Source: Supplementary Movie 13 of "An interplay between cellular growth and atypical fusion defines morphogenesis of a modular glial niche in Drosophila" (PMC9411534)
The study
The authors ask how cortex glia (CG), cells that surround neural stem cells in the Drosophila larval brain, build their network, and how neighbouring CG units relate to each other.

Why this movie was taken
To watch the border between two neighbouring CG clones live, in a dissected larval central nervous system kept in culture (ventral side of the ventral nerve cord), 48 h after larval hatching. No gene is knocked down. The CoinFLP method randomly makes CG express either GFP (green) or a red protein, mCherry (shown magenta); both fill the cytoplasm. Unlabelled areas are dark. Left panel: merge; middle and right: single channels in grey. The middle is labelled mCherry and the right GFP, but by shape the middle matches the green and the right the magenta of the merge, so these two labels seem swapped. Confocal, printed clock 0 to 153 min, about 3 min per frame (52 frames). No scale bar is visible in the frames seen.

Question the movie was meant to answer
What does the cytoplasm of two neighbouring, differently labelled CG clones do at their border over time?

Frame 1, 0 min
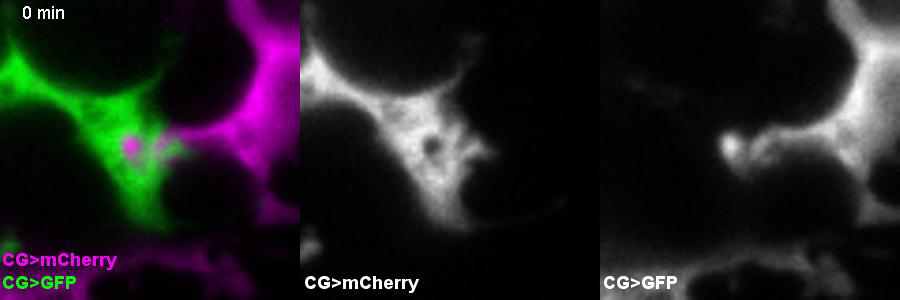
Cortex glia are large cells that spread thin cytoplasmic sheets around neural stem cells and their progeny, and together they form a continuous meshwork of chambers. In the larval brain this wrapping is known to support the stem cells and help shape their niche. CoinFLP has given two neighbouring glial clones different soluble fillers, so each marker reports where that clone's cytoplasm reaches. If the membranes between them stay intact, GFP and mCherry should remain apart however closely the cells interlock. If a cytoplasmic opening forms, the markers should spread into each other's territory.

At the start, the two clones are touching but still largely distinct. Both fit around rounded unlabelled spaces, probably stem cells or their lineages. The mCherry clone sends a narrow arm between two of these spaces to the GFP clone, which meets it with short, interdigitating fingers. A round mCherry body sits within the GFP territory and fills a matching gap in the GFP signal, so it displaces GFP cytoplasm rather than mixing with it. It is probably the tip of an mCherry protrusion pushed into the neighbour, although an engulfed fragment could look the same. The markers do overlap where the arm meets the fingers, but processes stacked in depth could explain this, so one frame cannot show exchange.

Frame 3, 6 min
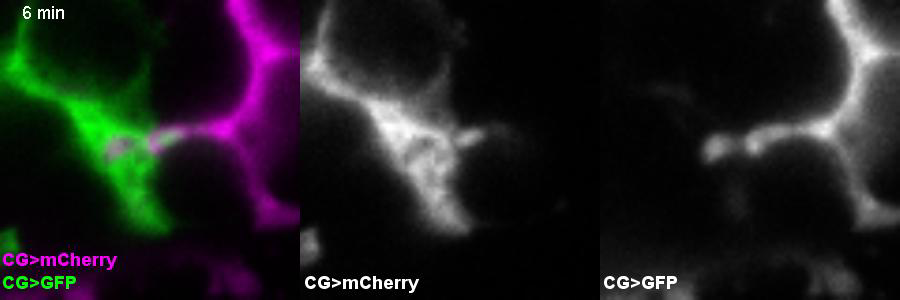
The two glial clones are actively remodelling their contact, with protrusions changing shape within minutes, while most of their cytoplasm stays separate. The mCherry body embedded in the GFP clone moves deeper and stretches by 3 min, trailing a faint tail toward the mCherry arm, then lies closer to the arm again at 6 min. That tail favours the tip of a protrusion over a free engulfed fragment, though the connection is too faint to settle it. By 6 min a second, much fainter mCherry patch shows in the GFP clone's tail beside the lower chamber.

In the other direction, the GFP clone's several short fingers give way to one main finger with a swollen end, lying along the mCherry arm. A weak, blurred GFP trace continues beyond it along much of the arm at 3 and 6 min, so the finger probably extends further just outside the focal plane. Actin-driven extension and bending probably underlies this probing. Neither marker has spread through the neighbour's main body, so the local overlap still fits interlocked or stacked processes. The broad mCherry sheet between chambers also looks thinner, but a small focus shift could explain that.

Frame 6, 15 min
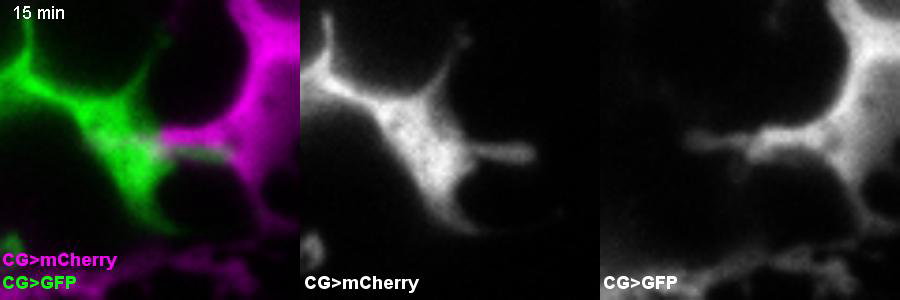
The two clones now clearly push processes into each other in both directions. The mCherry body inside the GFP clone is the swollen tip of a protrusion: at 9 min only a faint bridge joins it to the mCherry arm, but by 12 min a continuous neck does, which makes a free engulfed fragment unlikely. By 15 min this process is still connected but dimmer. A second, fainter mCherry knob sits in the GFP clone's tail at 9 and 12 min with no visible link and is gone by 15 min; it is probably another process tip crossing the focal plane, although a loose fragment could look the same.

The GFP finger appears as separate beads along the arm at 9 min, loses its sharp outline at 12 min, and at 15 min is a long finger running along the arm almost to its base. At 12 min a blurred GFP haze still follows the arm, so the finger had probably moved out of focus rather than withdrawn, and its sharp return by 15 min need not be regrowth.

The finger keeps a distinct edge beside the arm, and GFP has not filled the mCherry cell body, so there is still no sign of bulk cytoplasmic exchange. The mCherry sheet has broadened again, so its earlier thinning was not lasting and may have been a focus change.

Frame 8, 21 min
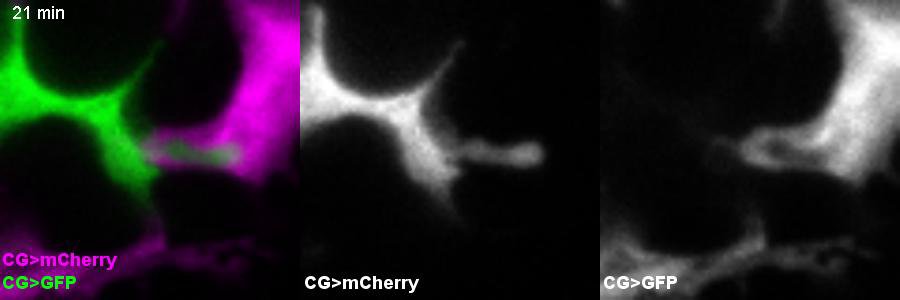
The GFP clone's finger is now sunk into the mCherry arm rather than lying along it. At 15 min it ran along one edge of the arm. By 18 min its swollen tip reaches the arm's base and sits in a matching hole in the mCherry signal, and by 21 min mCherry lines both sides of the finger, more faintly toward the lower chamber, and leaves a dim core along its length. One cell's cytoplasm displacing the other's is what two intact membranes would produce, with the mCherry cell probably folding inward around the finger. This weakens the idea that processes merely stacked in depth explain the overlap, and it argues against free mixing here.

The reverse protrusion has mostly left view: the mCherry process inside the GFP clone is a thin, faint remnant at 18 min and only a dim, rounded patch beyond the arm tip at 21 min, so it has either withdrawn or partly moved out of the optical plane. The GFP body near the border narrows as the mCherry territory broadens, but a focus shift could contribute. Neither marker has filled the other clone.

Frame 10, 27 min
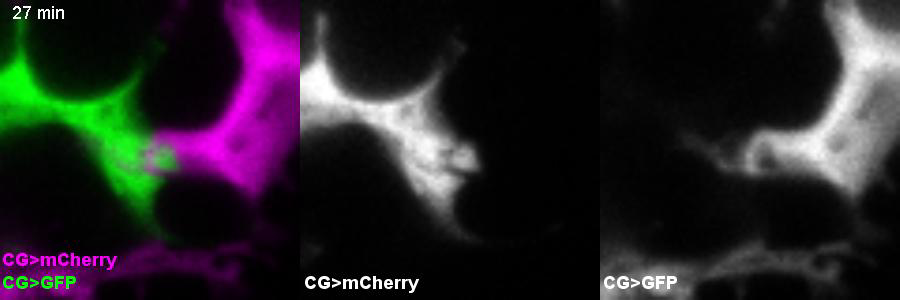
The GFP finger is being pulled back out of the mCherry arm, and the mCherry cell closes in behind it. The finger spans the arm at 21 min, reaches only about halfway at 24 min, and is a rounded stub cupped by the arm's tip at 27 min. The mCherry-poor core shortens in step, and the vacated arm fills with mCherry. This stepwise withdrawal fits real retraction better than a focus change, probably as the finger's actin support is dismantled and the invaginated mCherry membrane relaxes. No detectable GFP remains in the vacated arm, so this deep insertion left no visible cytoplasmic transfer.

As the finger withdraws, mCherry pushes the other way again: by 27 min a thin, irregular process runs from the arm tip into the GFP body, which has widened and shows small gaps near the contact. Dim patches within the mCherry cell body contain no visible GFP, so they are probably organelles or unlabelled inclusions rather than GFP processes.

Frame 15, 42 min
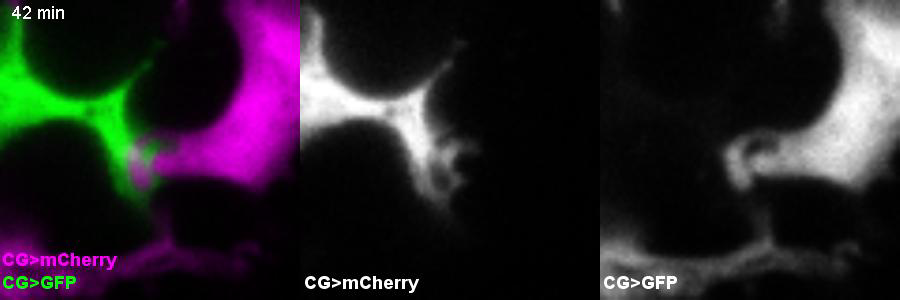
The two clones swap roles at the border again, each making room for the other's process, and their cytoplasm still does not mix. The GFP stub seen at 27 min was only a pause in withdrawal: by 30 min it swells into an oval knob inside the mCherry arm, still there at 33 min with mCherry around it. It then thins to a slender bent finger by 39 min and a short hook by 42 min.

As the knob shrinks, the mCherry cell's thin process into the GFP body fades, while its arm tip advances as a blunter lobe from 36 min. By 42 min this lobe fills a matching hole in the GFP signal, and the GFP hook fills a notch in mCherry, so the cells are mutually hooked. Local actin remodelling and membrane folding probably drive this.

The mCherry body broadens as the GFP body narrows, and another mCherry strand appears below the contact; a focus shift may contribute. Neither marker has flooded the neighbour, which argues against a lasting cytoplasmic opening here.

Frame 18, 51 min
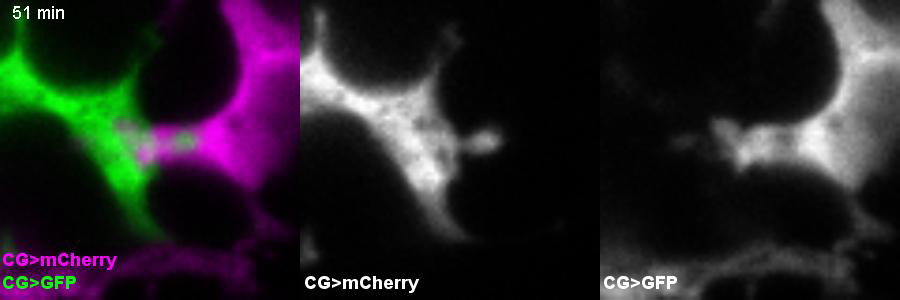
The two clones undo their mutual hook and interlock again as straighter processes, still without bulk mixing. By 45 min the curled GFP hook has opened into short fingers, and the mCherry lobe it faced has flattened into a strip along the GFP body. One GFP finger then lengthens into the mCherry arm, and by 51 min it ends in a swollen tip on a thin neck. mCherry is dimmer along this finger at 48 min and around its tip at 51 min, consistent with renewed membrane folding around it rather than cytoplasmic entry.

In the other direction, the mCherry strip rounds into a bulb that looks nearly detached at 48 min, then rejoins the arm as a lobed tip by 51 min. Its link probably thinned or left the optical plane. A faint mCherry spot now lies deeper in the GFP clone, perhaps the end of a fine process, though a shed fragment is possible.

The GFP body widens as the mCherry arm narrows and part of its cell body dims; chamber outlines shift too, so a focus change probably contributes.

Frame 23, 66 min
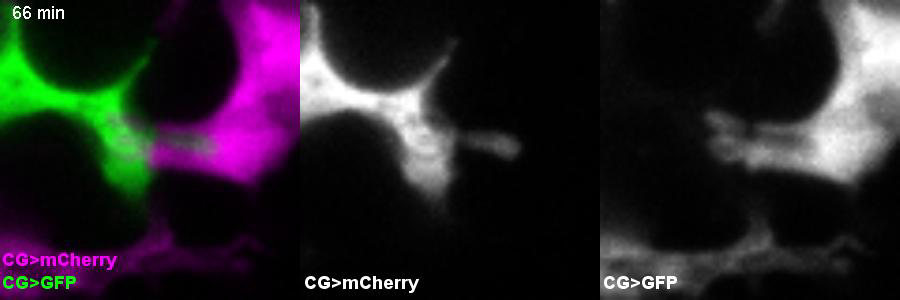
The two clones deepen their interlocking in both directions, and each still displaces the other's cytoplasm rather than mixing with it. The GFP finger keeps its knob-on-a-neck shape until 57 min, shortens and swells at 60 min, then lengthens by 63 min and reaches the base of the mCherry arm. mCherry now borders a dim core along the finger, as at 21 min, so the mCherry cell has probably folded inward around the finger again. By 66 min the finger's base is faint, perhaps because its neck is thinning or leaving the focal plane.

Meanwhile, the mCherry tip rounds into a bulb in a matching GFP hole, gains a second lobe by 60 min, and becomes two shorter prongs by 66 min. GFP curls around and between them, suggesting nested folds. The deeper mCherry spot joins the arm through a faint strand at 54–57 min before fading, favouring a fine process over a shed fragment.

The GFP body's lower tail shortens as the mCherry body broadens, but chamber outlines change too, so focus drift probably contributes.

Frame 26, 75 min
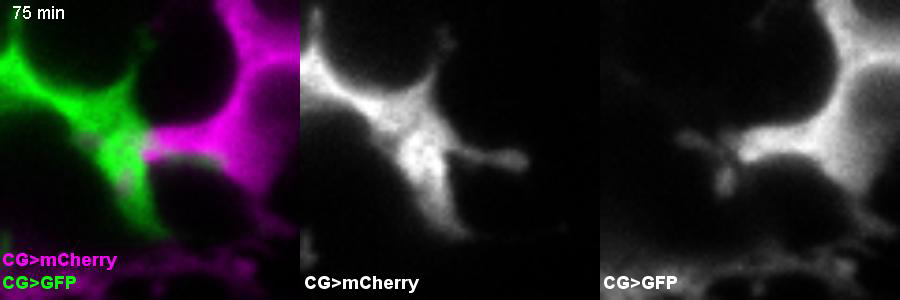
The GFP clone's finger shifts from inside the mCherry arm to its edge, while the mCherry clone's processes branch within the GFP territory. At 69 min the finger is again joined to the GFP body and still fills an mCherry-poor core, so its faint base at 66 min was not a lasting break. By 72 min it curls across the arm's base, where its tip overlaps bright mCherry, probably stacked in depth. By 75 min it has straightened into a thin neck with a swollen tip between the arm and the chamber below. No visible GFP remains where the curl lay, which argues against cytoplasmic transfer there.

In the other direction, the two mCherry prongs round into a lobed knob by 69 min, then split into fine, diverging processes with swollen ends by 75 min, one reaching deeper into the GFP body.

The GFP tail lengthens along the lower chamber as the mCherry arm thins, but the chambers also change outline, so focus drift probably contributes. Neither clone's main body fills with the other marker.

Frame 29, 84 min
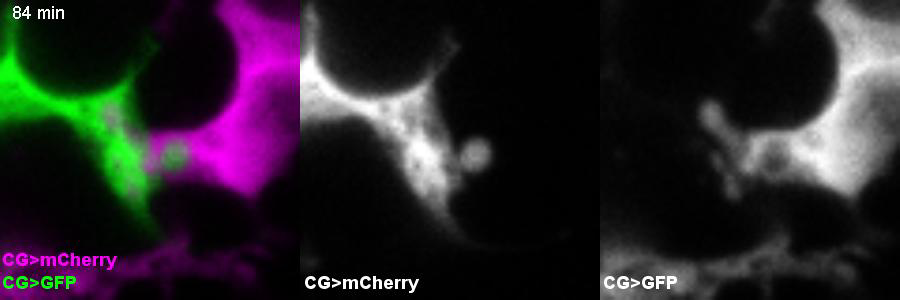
The GFP clone's finger goes from lying beside the mCherry arm to being enclosed by it, while the mCherry clone keeps sending changing processes the other way. The finger shortens and tapers by 78 min, then lengthens again along the arm's lower edge at 81 min. By 84 min it is a round knob in a matching mCherry hole, with mCherry on the side facing the lower chamber too. The mCherry cell has probably folded around it, although a shift in focal plane could contribute, since the arm and cell body broaden as the GFP body narrows. The knob's link to its own clone is faint, so pinching off is possible but not shown.

In the other direction, a long, thin mCherry process runs far along the GFP body at 78 min, beside two shorter processes that already end in knobs. The long process is gone by 81 min, withdrawn or out of plane, and an extra rounded knob now lies near the path it had taken, perhaps its retracted tip. By 84 min this uppermost knob sits on a stalk and matches a dim patch in GFP, so displacement without visible mixing continues.

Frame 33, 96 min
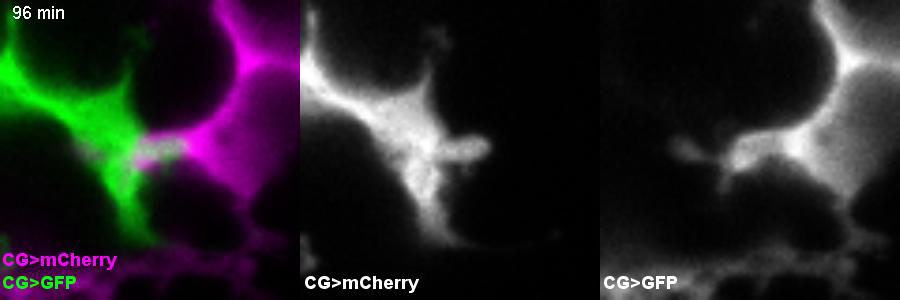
The GFP clone's finger repeatedly changes direction inside the mCherry arm, while an mCherry process reaches right across the GFP body. At 87 min the finger is a straight rod joined to its own clone, so the round knob at 84 min was probably a bent finger cut in cross-section, not a pinched-off piece. It swings toward the arm's lower edge as a club by 90 min, its neck out of view, shortens to an irregular stub by 93 min, then straightens again by 96 min.

An mCherry-poor slot follows the finger at 87 and 90 min, as expected if the mCherry membrane refolds around it. By 96 min the slot is lost and both markers overlap, probably stacked in depth, since GFP still stops at the fingertip.

In the other direction, mCherry knobs, one filling a GFP hole at 90 min, give way to a thin process with a swollen end by 96 min. The mCherry body dims centrally as the GFP body broadens, probably partly focus drift.

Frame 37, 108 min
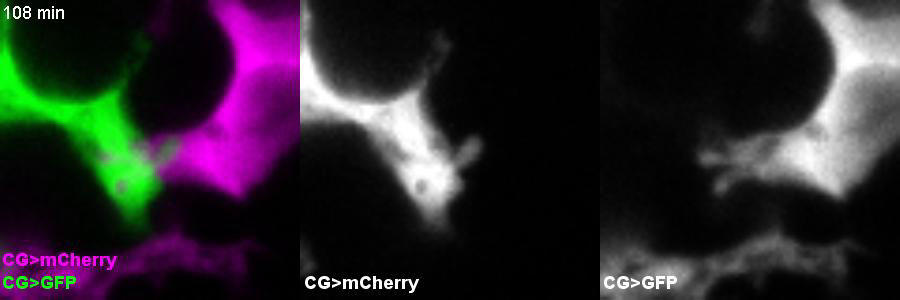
The GFP clone pulls back most of its finger and then pushes out again, while the mCherry clone rebuilds its processes on the other side of the border. By 99 min the finger is a long, slender rod in the mCherry arm. It shortens to a knobbed stub by 102 min and a small bud by 105 min, then regrows as a short, oblique rod by 108 min. Vacated parts of the arm keep no visible GFP. The 99 min overlap, which lacks a clear mCherry-poor core, therefore probably reflects stacking in depth, and the 108 min rod again lies in an mCherry-dim notch.

The mCherry process crossing the GFP body keeps its swollen tip at 99 min, becomes shorter and branched by 102 min, extends thinly at 105 min, and is replaced by stubbier prongs by 108 min. One prong's tip fills a round GFP hole, supporting intact membranes. A dark spot near the arm's base contains no GFP, so it is probably an organelle or inclusion. Focus drift probably contributes to the broader mCherry body by 108 min.

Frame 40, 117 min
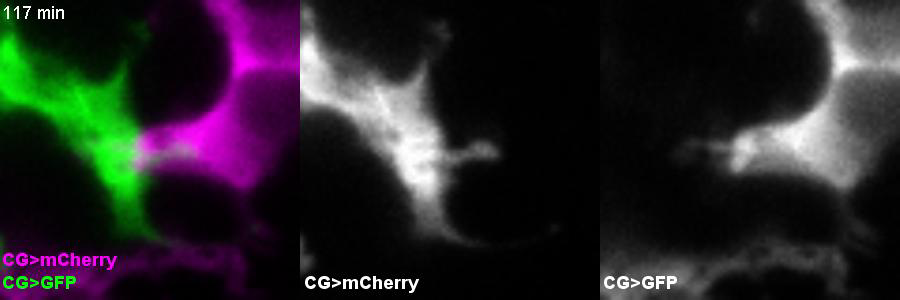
The GFP clone's finger swings into line with the mCherry arm, is tightly enclosed, then pushes deeper. The oblique rod becomes a horizontal knob by 111 min, fitting an mCherry hole that is sharply rimmed at 114 min, as expected if the mCherry cell folds inward around it. By 117 min the finger is a longer, thinner neck with a swollen tip. It now overlaps bright mCherry, probably stacked in depth, because GFP still ends at the tip. A dim patch near the knob's former position has little GFP and may be an emptied pocket or an organelle.

In the other direction, the mCherry prongs become fine, branching processes by 111 min. One rounded tip fills a GFP hole at 114 min, and by 117 min mainly one thin process remains.

A fine GFP process that curves around the lower chamber, dimly visible on and off since the start, is faint at 114 min and clear at 117 min. Since the GFP body broadens and the mCherry body dims together, focus drift probably explains why it comes and goes.

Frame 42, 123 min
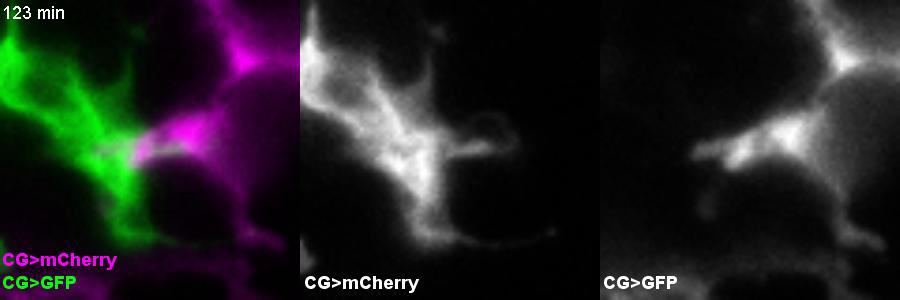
The GFP clone pushes its finger to the base of the mCherry arm, and a finer GFP structure then comes into view beside it. By 120 min the finger is a long, straight rod whose outer half fills an mCherry-poor core, so the overlap at 117 min was not the start of mixing. A weak GFP haze already lies alongside the rod, between it and the upper chamber. By 123 min the finger's thick part is shorter and lies along the arm's lower edge, while the haze has sharpened into a faint loop that meets the finger and arches around the brightest mCherry lobe. Because the haze was present beside the still-straight finger, the loop is more likely a side fold, thin filopodium or sheet edge coming into focus than the fingertip curling over. Its narrow outline argues against GFP spilling freely into the arm.

In the other direction, the thin mCherry process thickens into a blunt club within the GFP body, and a fainter mCherry patch appears below it, perhaps a second process partly out of plane.

The fine GFP process around the lower chamber persists. Both clone bodies change outline and the mCherry body dims, so focus drift probably contributes.

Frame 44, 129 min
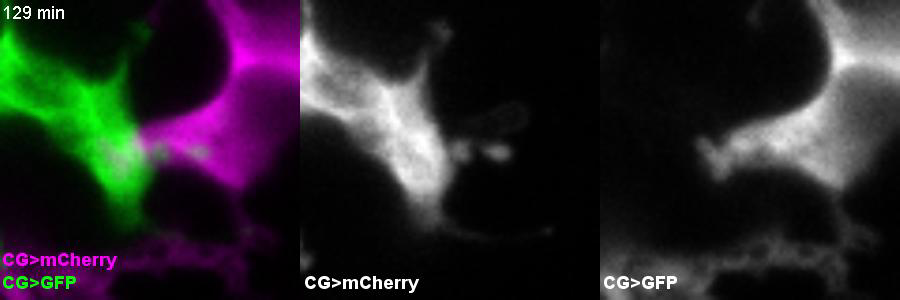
The GFP clone's finger first bends around the lower chamber, then appears as two separate beads within the mCherry arm. At 126 min a thin neck carries a broader tip that slopes along the arm's chamber-facing edge. By 129 min one bead sits near the GFP body and another near the arm's base, with no visible link. Similar beads at 9 min were followed by an extended finger, so the neck has probably thinned or weaves through the focal plane, though pinching off remains possible. The nearer bead lies in an mCherry-dim spot, while the farther one overlaps mCherry without spreading.

The fine GFP loop persists and lengthens within mCherry territory. Its still-empty outline supports a thin process or sheet edge rather than leaking cytoplasm.

In the other direction, the mCherry club splits into two prongs by 126 min, which remain as a forked, lobed tip at 129 min. The mCherry body and the meshwork beyond the lower chamber become more visible, probably partly through focus drift.

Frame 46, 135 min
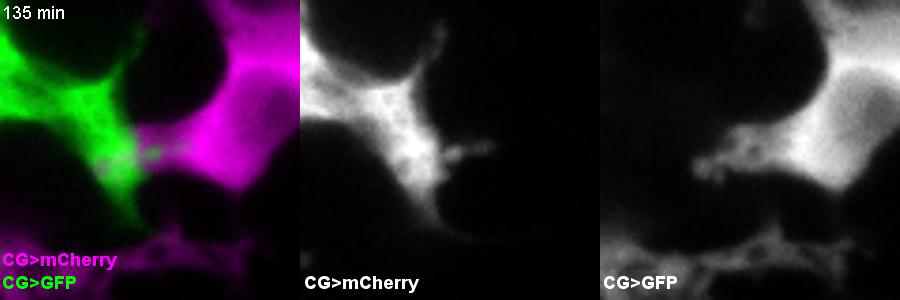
The GFP clone re-forms its finger as one continuous process, then pulls most of it back. By 132 min the two beads have been replaced by a thin, wavy strand running from the GFP body to the arm's base. This makes pinching off at 129 min less likely: the beads were probably swellings on a finger whose neck thinned or left the plane. The faint loop now meets the strand's far end, so it is probably a fold or fine branch of the same process. By 135 min only a bead with a short tail remains and the loop is gone. The vacated base shows no visible GFP, so again there is no sign of transfer.

In the other direction, the mCherry fork becomes an oval bulb filling a GFP hole at 132 min, with no visible link to its arm. By 135 min a lobed tip is joined to the arm again, favouring a thinned or out-of-plane neck over a shed fragment.

The fine GFP process around the lower chamber fades by 135 min, perhaps through focus drift.

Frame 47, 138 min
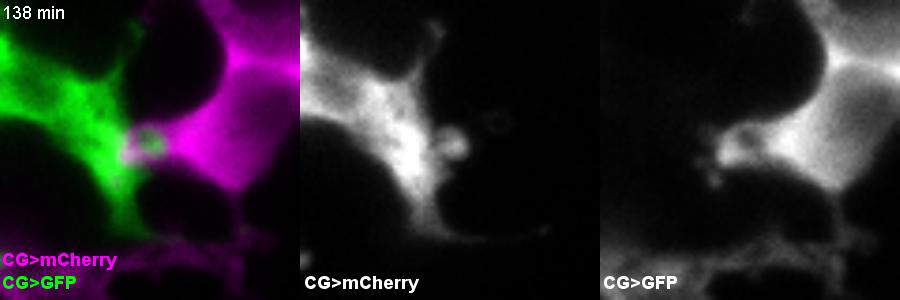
The GFP clone draws its finger back into a round knob beside its own body, and the mCherry arm encloses it. The bead with a tail seen at 135 min is now a compact swelling that fills a matching mCherry hole, with mCherry visible all around it, so the mCherry membrane has probably refolded around a shortened finger. A rod bent through the focal plane would give the same cross-section.

Deeper in the mCherry territory, a faint, tiny GFP ring appears with no visible link to the knob. It is probably a fine curled process or a sheet edge, perhaps part of the earlier loop, though a shed fragment is possible. Its confined outline argues against leaked GFP.

In the other direction, the mCherry tip brightens against the GFP body and puts out small beaded side processes. The fine GFP process around the lower chamber returns, ending in a bead, so its fading was not lasting. The mCherry body dims and its strand to the lower meshwork appears, probably partly through focus drift.

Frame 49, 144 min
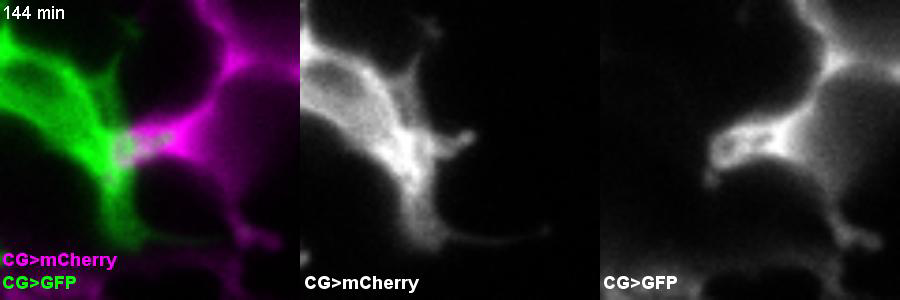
The GFP clone turns its enclosed knob back into a visible finger, with the mCherry arm still wrapped around it. At 141 min the knob is compact, brighter and slightly elongated, with only a faint link to its own clone, and it fills a small round mCherry hole. By 144 min a bent, slender finger with a swollen tip joins the GFP body, and an irregular mCherry-dim slot follows its outer part. The knob was therefore probably a shortened or bent finger seen in cross-section, not a severed piece, and its reappearance again fits two intact membranes sliding past each other.

The tiny GFP ring has disappeared without any diffuse GFP around it, so it gives no evidence of transfer.

In the other direction, the mCherry tip draws in most of its beaded side processes and becomes a blunt lobe with a dim centre where GFP is present, probably interlocked folds.

The mCherry sheet thins to a rim around a rounded chamber, a dim oval sharpens inside the GFP body and the lower meshwork fades, so focus drift probably contributes.

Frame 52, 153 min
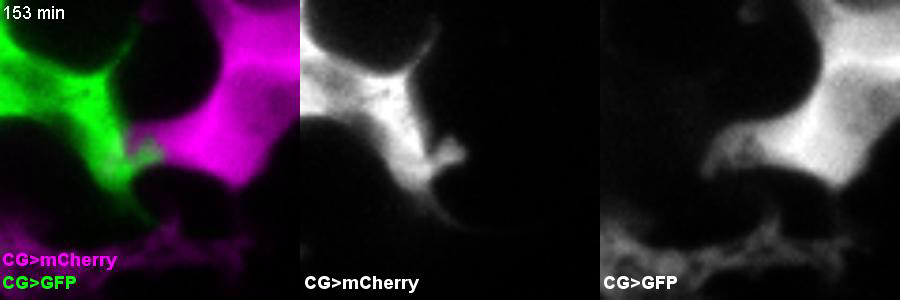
The GFP clone pulls its finger back into a folded knob and then extends it again, and the movie ends with the clones still interlocked rather than mixed. By 147 min the slender finger is a ring-like swelling against the GFP body, and the vacated base of the mCherry arm is filled with mCherry, with no visible GFP left behind. The swelling is a lobed bud at 150 min and a short stalk with a knobbed tip by 153 min, where the mCherry is patchy and dim, as expected if the membranes fold around each other.

In the other direction, the mCherry tip keeps a small beaded hook at 147 min, then becomes a dimmer, curved lobe.

The mCherry sheet abruptly fills the rounded chamber outline by 153 min as the GFP body narrows. This is probably mostly a focus shift into the glial sheet capping that chamber.

Over 153 min, neither marker floods the other clone. Repeated probing and infolding therefore produced no detectable bulk exchange at this border, though slight transfer, or fusion between other CG pairs, cannot be excluded.

